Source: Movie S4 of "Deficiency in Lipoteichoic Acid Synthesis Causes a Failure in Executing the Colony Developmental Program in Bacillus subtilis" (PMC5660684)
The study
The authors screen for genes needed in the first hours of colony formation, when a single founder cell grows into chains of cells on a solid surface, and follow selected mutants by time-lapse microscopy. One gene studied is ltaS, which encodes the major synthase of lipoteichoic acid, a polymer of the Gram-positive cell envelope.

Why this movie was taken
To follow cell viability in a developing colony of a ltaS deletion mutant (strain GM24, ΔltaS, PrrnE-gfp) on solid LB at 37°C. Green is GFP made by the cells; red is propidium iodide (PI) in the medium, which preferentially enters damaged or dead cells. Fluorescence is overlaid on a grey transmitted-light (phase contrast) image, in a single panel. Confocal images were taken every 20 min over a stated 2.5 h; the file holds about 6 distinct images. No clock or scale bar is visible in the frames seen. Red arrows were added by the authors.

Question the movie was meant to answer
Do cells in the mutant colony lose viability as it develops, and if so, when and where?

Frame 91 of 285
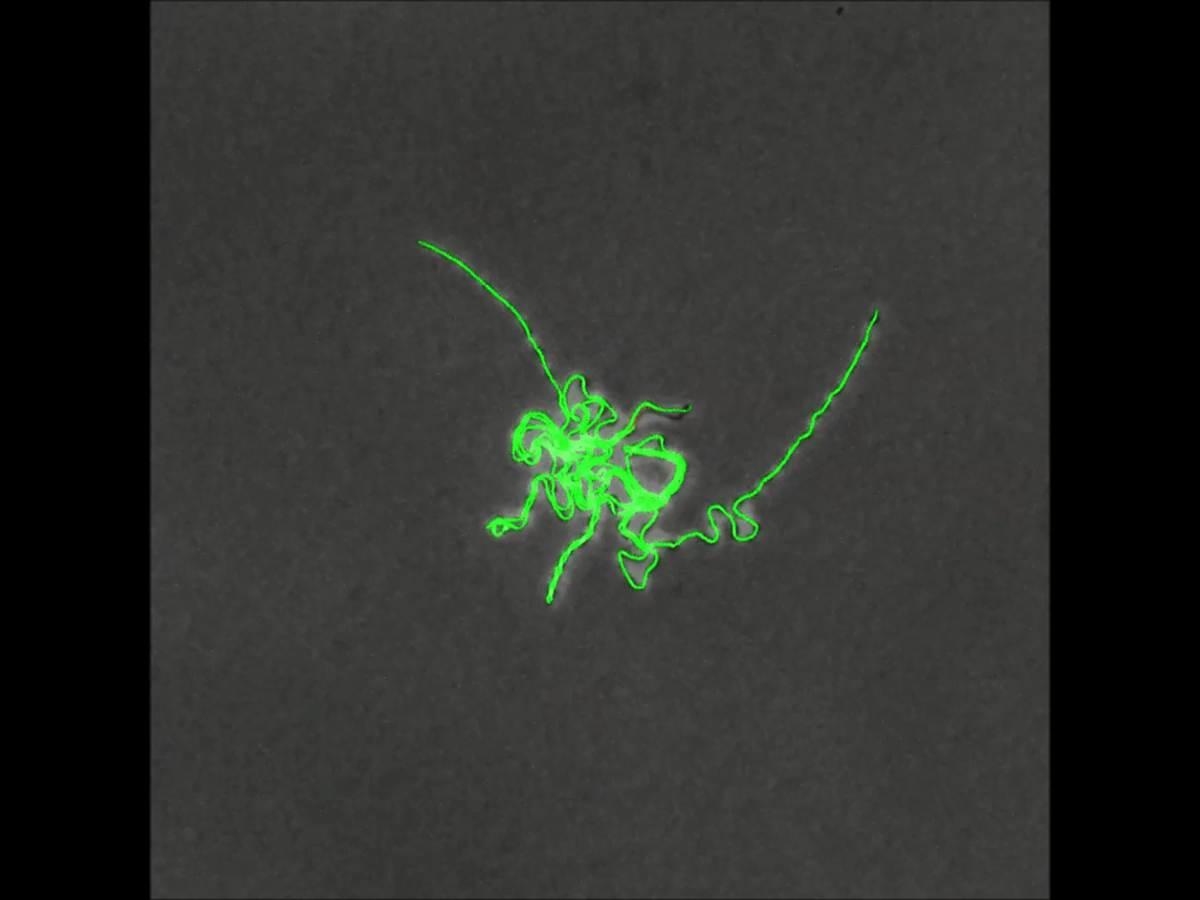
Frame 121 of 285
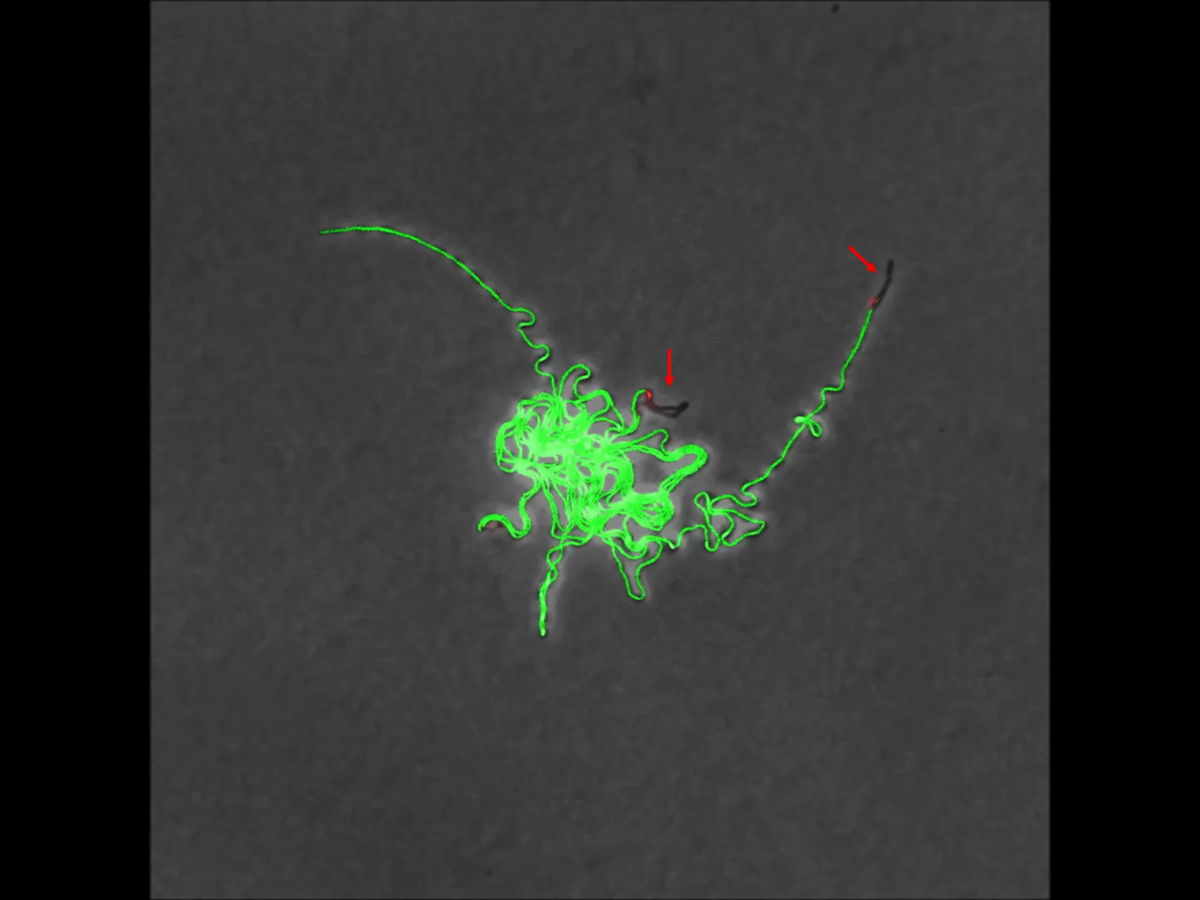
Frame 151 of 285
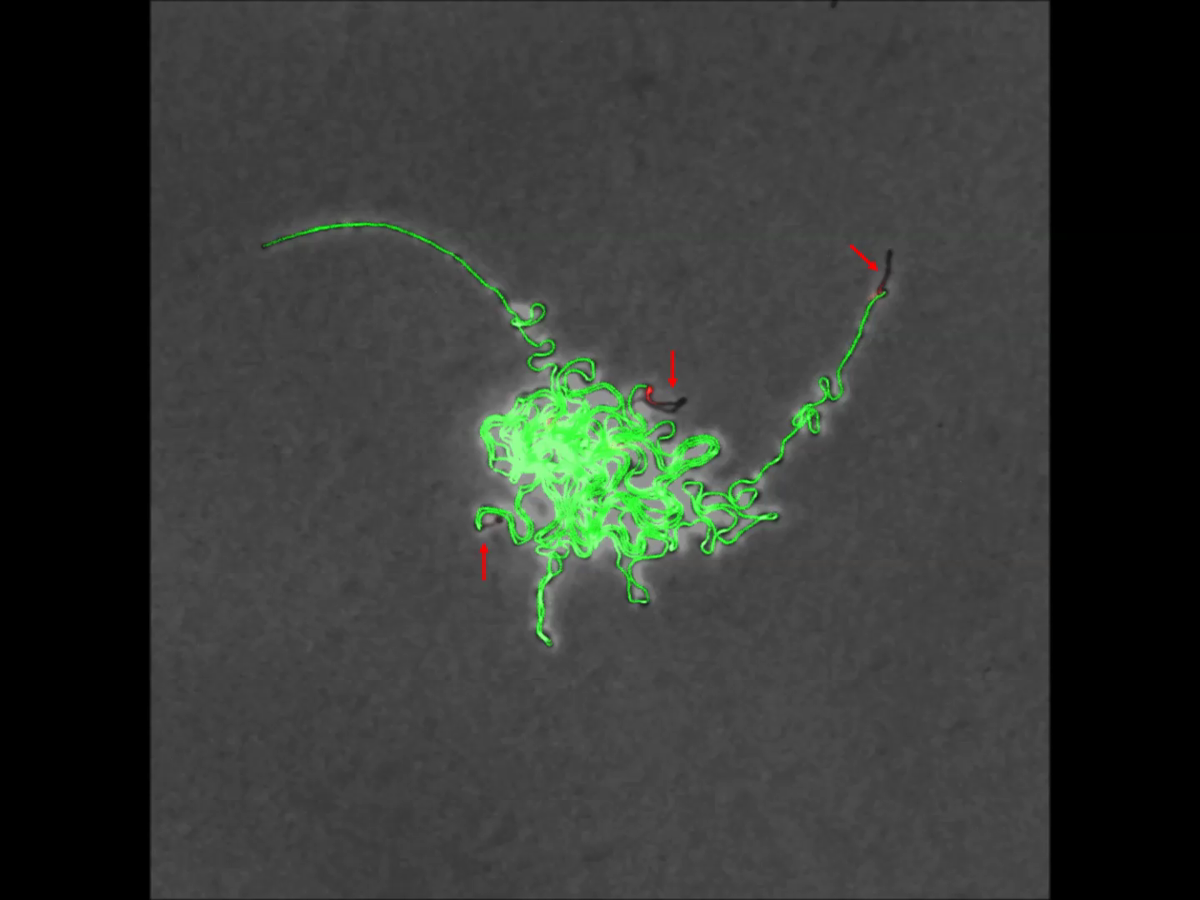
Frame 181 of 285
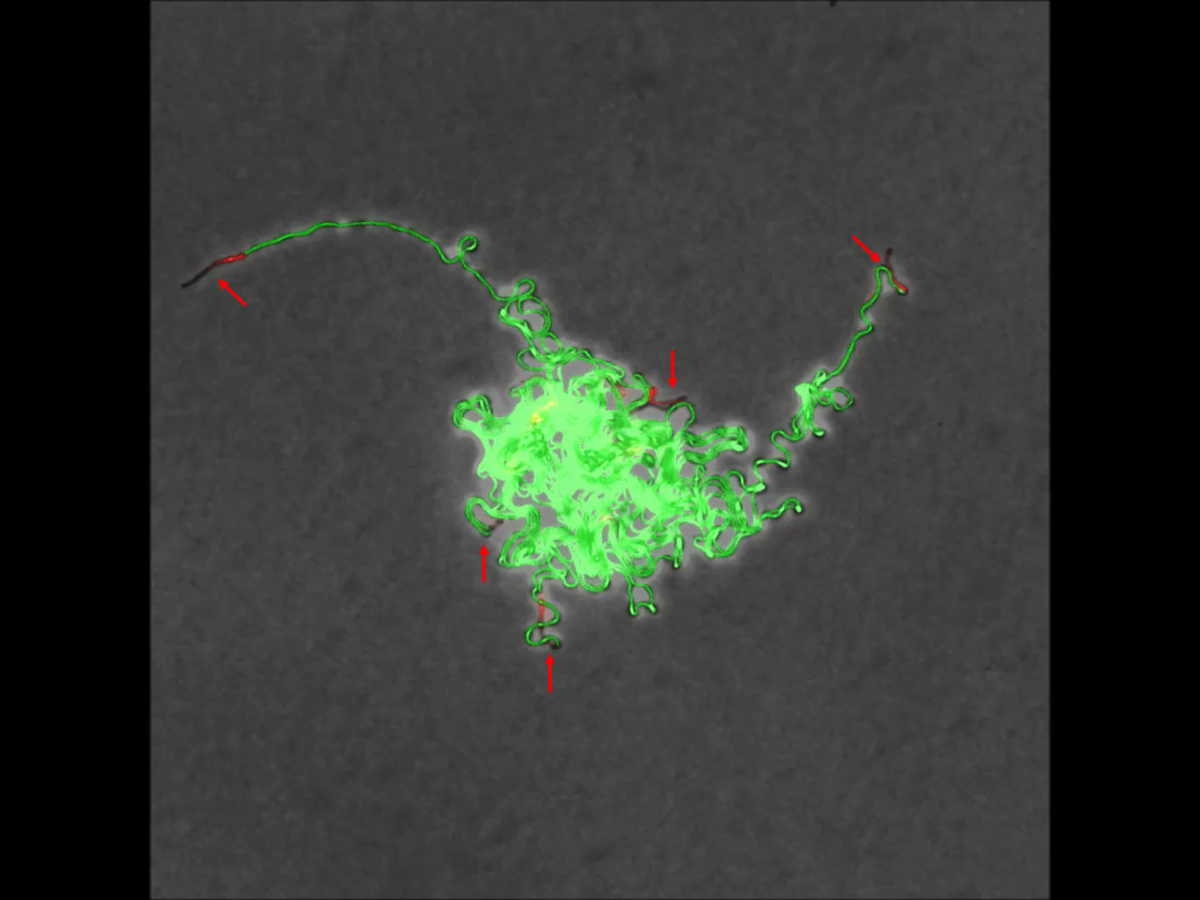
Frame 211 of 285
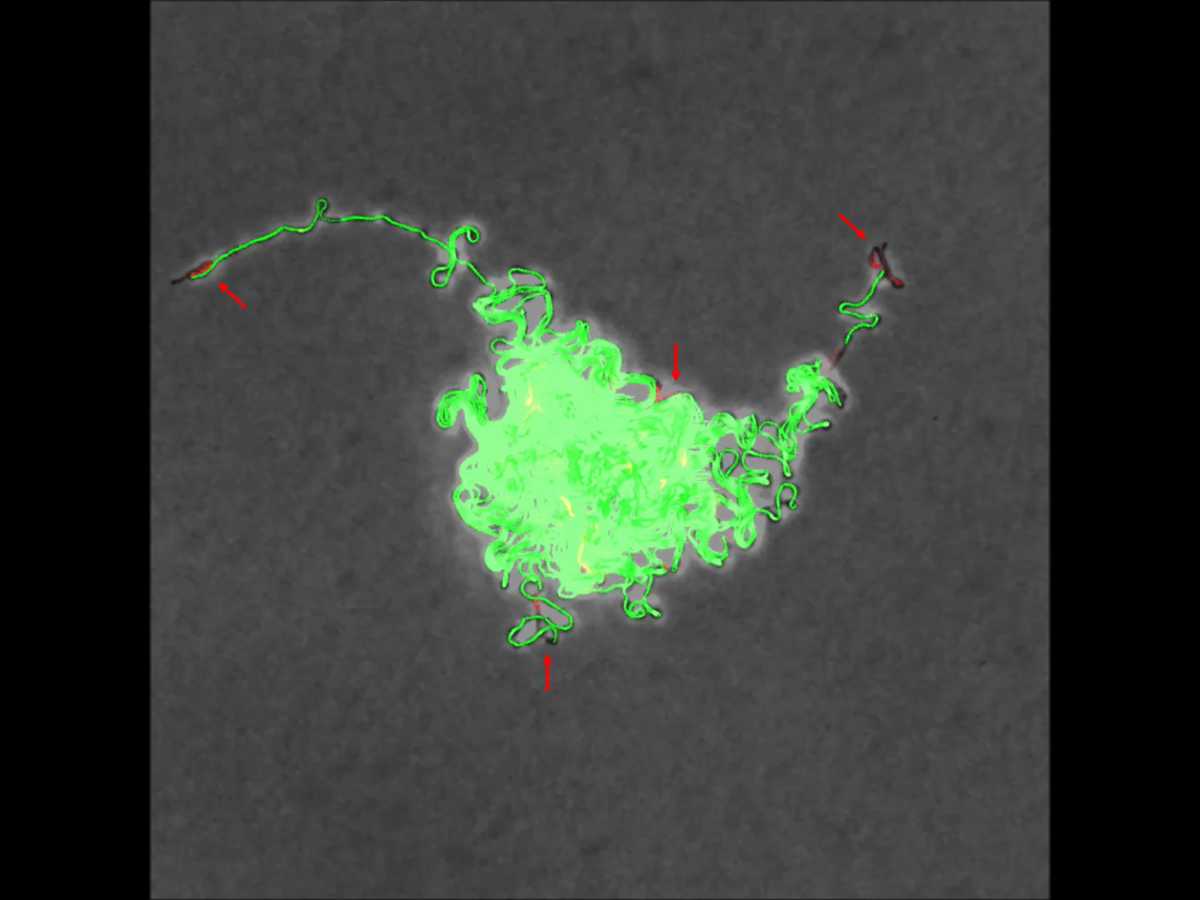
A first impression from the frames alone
PI-rich cells sit at the live-dead border and PI-poor cells lie outside them, and at the first site this order barely changes. Seen: at three dead sites PI is strongest beside GFP-filled cells, while the outer remnants show little PI. At the side arm the bright inner end persists from frame 121 to at least 181, with no clear migration. Inference: if PI simply faded with time since death, the inner patch should also fade or the bright zone should move as the border moves. A near-stationary border suggests two kinds of death: lysis with nucleic acid loss in outer cells, and permeabilisation with DNA retained in border cells. A simple clock of nucleic acid loss is the main alternative. PI alone would undercount deaths either way.

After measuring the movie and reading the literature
Dead chain ends stain reddest beside living cells
At four dead chain ends in this mutant colony, the dead-cell dye was strongest toward the living part of the chain and weak or absent in the outermost dead cells, so the dye alone misses some of the dead; why is not shown.

The ends of cell chains die in this ltaS mutant colony. The reader saw propidium iodide (PI) strongest in dead cells next to living ones, with little in the cells outside them, and inferred two kinds of death from the stability of that order.

The tests that would decide the mechanism cannot be run: the file has eight images 20 minutes apart, no raw channels, and a red channel clipped at black, so "no PI" means below the display threshold.

The order itself is real but not universal. It is present at 4 of 4 dead free ends measured in this movie, all in one colony: side, right, left and, less cleanly, bottom. In Video7 it is present at 2 of 3; the third is almost uniformly red. An interior dead stretch here is nearly flat, and the arrowed lower-left site was missed. At the side and right arms, outer cells went from green to grey within one interval without displayed PI.

Its stability is mixed. The inner side-arm peak stays similar for 40 minutes (170, 202, 176). Outer PI rises at the side and right arms, stays at zero at the left tip for one interval, and falls at the bottom. Much of the rise is in frame 181, which is slightly tinted and where living chains lie over the traces; only the right arm keeps it in a clean frame. I therefore do not claim a general outward spread.

The best account is that outer cells are lysed ghosts that lost GFP and most stainable nucleic acid, while inner dead cells still hold it. That is inference. A near-stationary border does not separate two kinds of death from two stages of one, because a bright stage shorter than 20 minutes would be missed. A second strand lying along the ghost is another live rival, since arms are often double and living chains fold back over dead ones.

The source paper shows the pattern in Figures 4A, 4C, 5C and most plainly S4B but does not discuss it in the passages read. Its Methods count GFP-negative neighbours of PI-positive cells as dead, so the undercount was known. The nearest paper I opened, PMC5007472, already separates PI-losing ghosts from stably PI-positive dead cells in other bacteria. What is left as new is only the spatial order along B. subtilis chains, a modest new case of a known kind.

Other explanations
1. Two fixed kinds of death (reader's choice), about 0.2. For: both states coexist from the first dead image; inner side-arm peak persists. Against: outer PI later rises at side and R, though frame 181 is tinted. A stationary border cannot separate this from stages.

2. Simple clock, each cell brightens then loses PI, about 0.15. For: bottom arm outer segments fall from 30,8,8 to 6,0,0 and R falls from f181 to f211; a bright stage shorter than 20 min would be missed. Against: no fading of the side inner peak from f121 to f181.

3. Late spread of nucleic acid or late staining along ghosts, about 0.05. For: R at f211 in a clean frame, side at f181, and Fig 5C where the dark outer stretch at 60 min is redder at 75 min. Against: L tip still 0, bottom opposite, frame 181 tint, Fig S4B outer run dark from 195 to 245 min.

4. Two strands: one strand's dead end or a sliding live chain lies on another's ghost, about 0.1. For: arms are often double; folded green chains overlie R, L and bottom; in Fig S4B the red piece ends at the outer tip after folding. Against: R outermost remnant gains red beyond the green chain.

5. Display clipping exaggerates 'none', but cannot create the 70-200 inner signal or its repeat in other images.

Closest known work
Nearest opened: PMC5007472. Single-cell PI time-lapse separates lysed ghosts that lose DNA and PI from dead cells with a stable PI plateau, and shows extracellular DNA staining at lysis. Same: both outcomes and the undercount. Different: other species, drugs or toxin, no chain position. Left as new: only the order along a B. subtilis chain.

PMC5660684 (source, opened): pictures the order, does not analyse it.
PMC6482146 (opened): PI stains extracellular nucleic acid around intact biofilm cells; a reason not to read PI as death of that cell.
PMC9973362 (opened): LTA regulates the LytE autolysin in B. subtilis; makes lysis plausible; no PI geometry in passages read.
PMC4834629 (abstract only): explosive lysis releases DNA in Pseudomonas.

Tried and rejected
Chroma blur as cause of the gradient: rejected, outer 20 px or more read 0 while inner reads 70-200. Global gain change as the sole cause of higher outer PI at frame 181: weakened by the L tip at 0 in the same frame and by R at 211, but the bottom arm also reads higher at 181 than 211, so not excluded. PI halo outside border cells: red width 4-6 px is about chain width, not demonstrated. General outward spread of PI: withdrawn after the bottom arm went the other way. Lower-left arrowed site: crop missed the cells, no result. Side arm at 211: GFP saturates over it, not used.

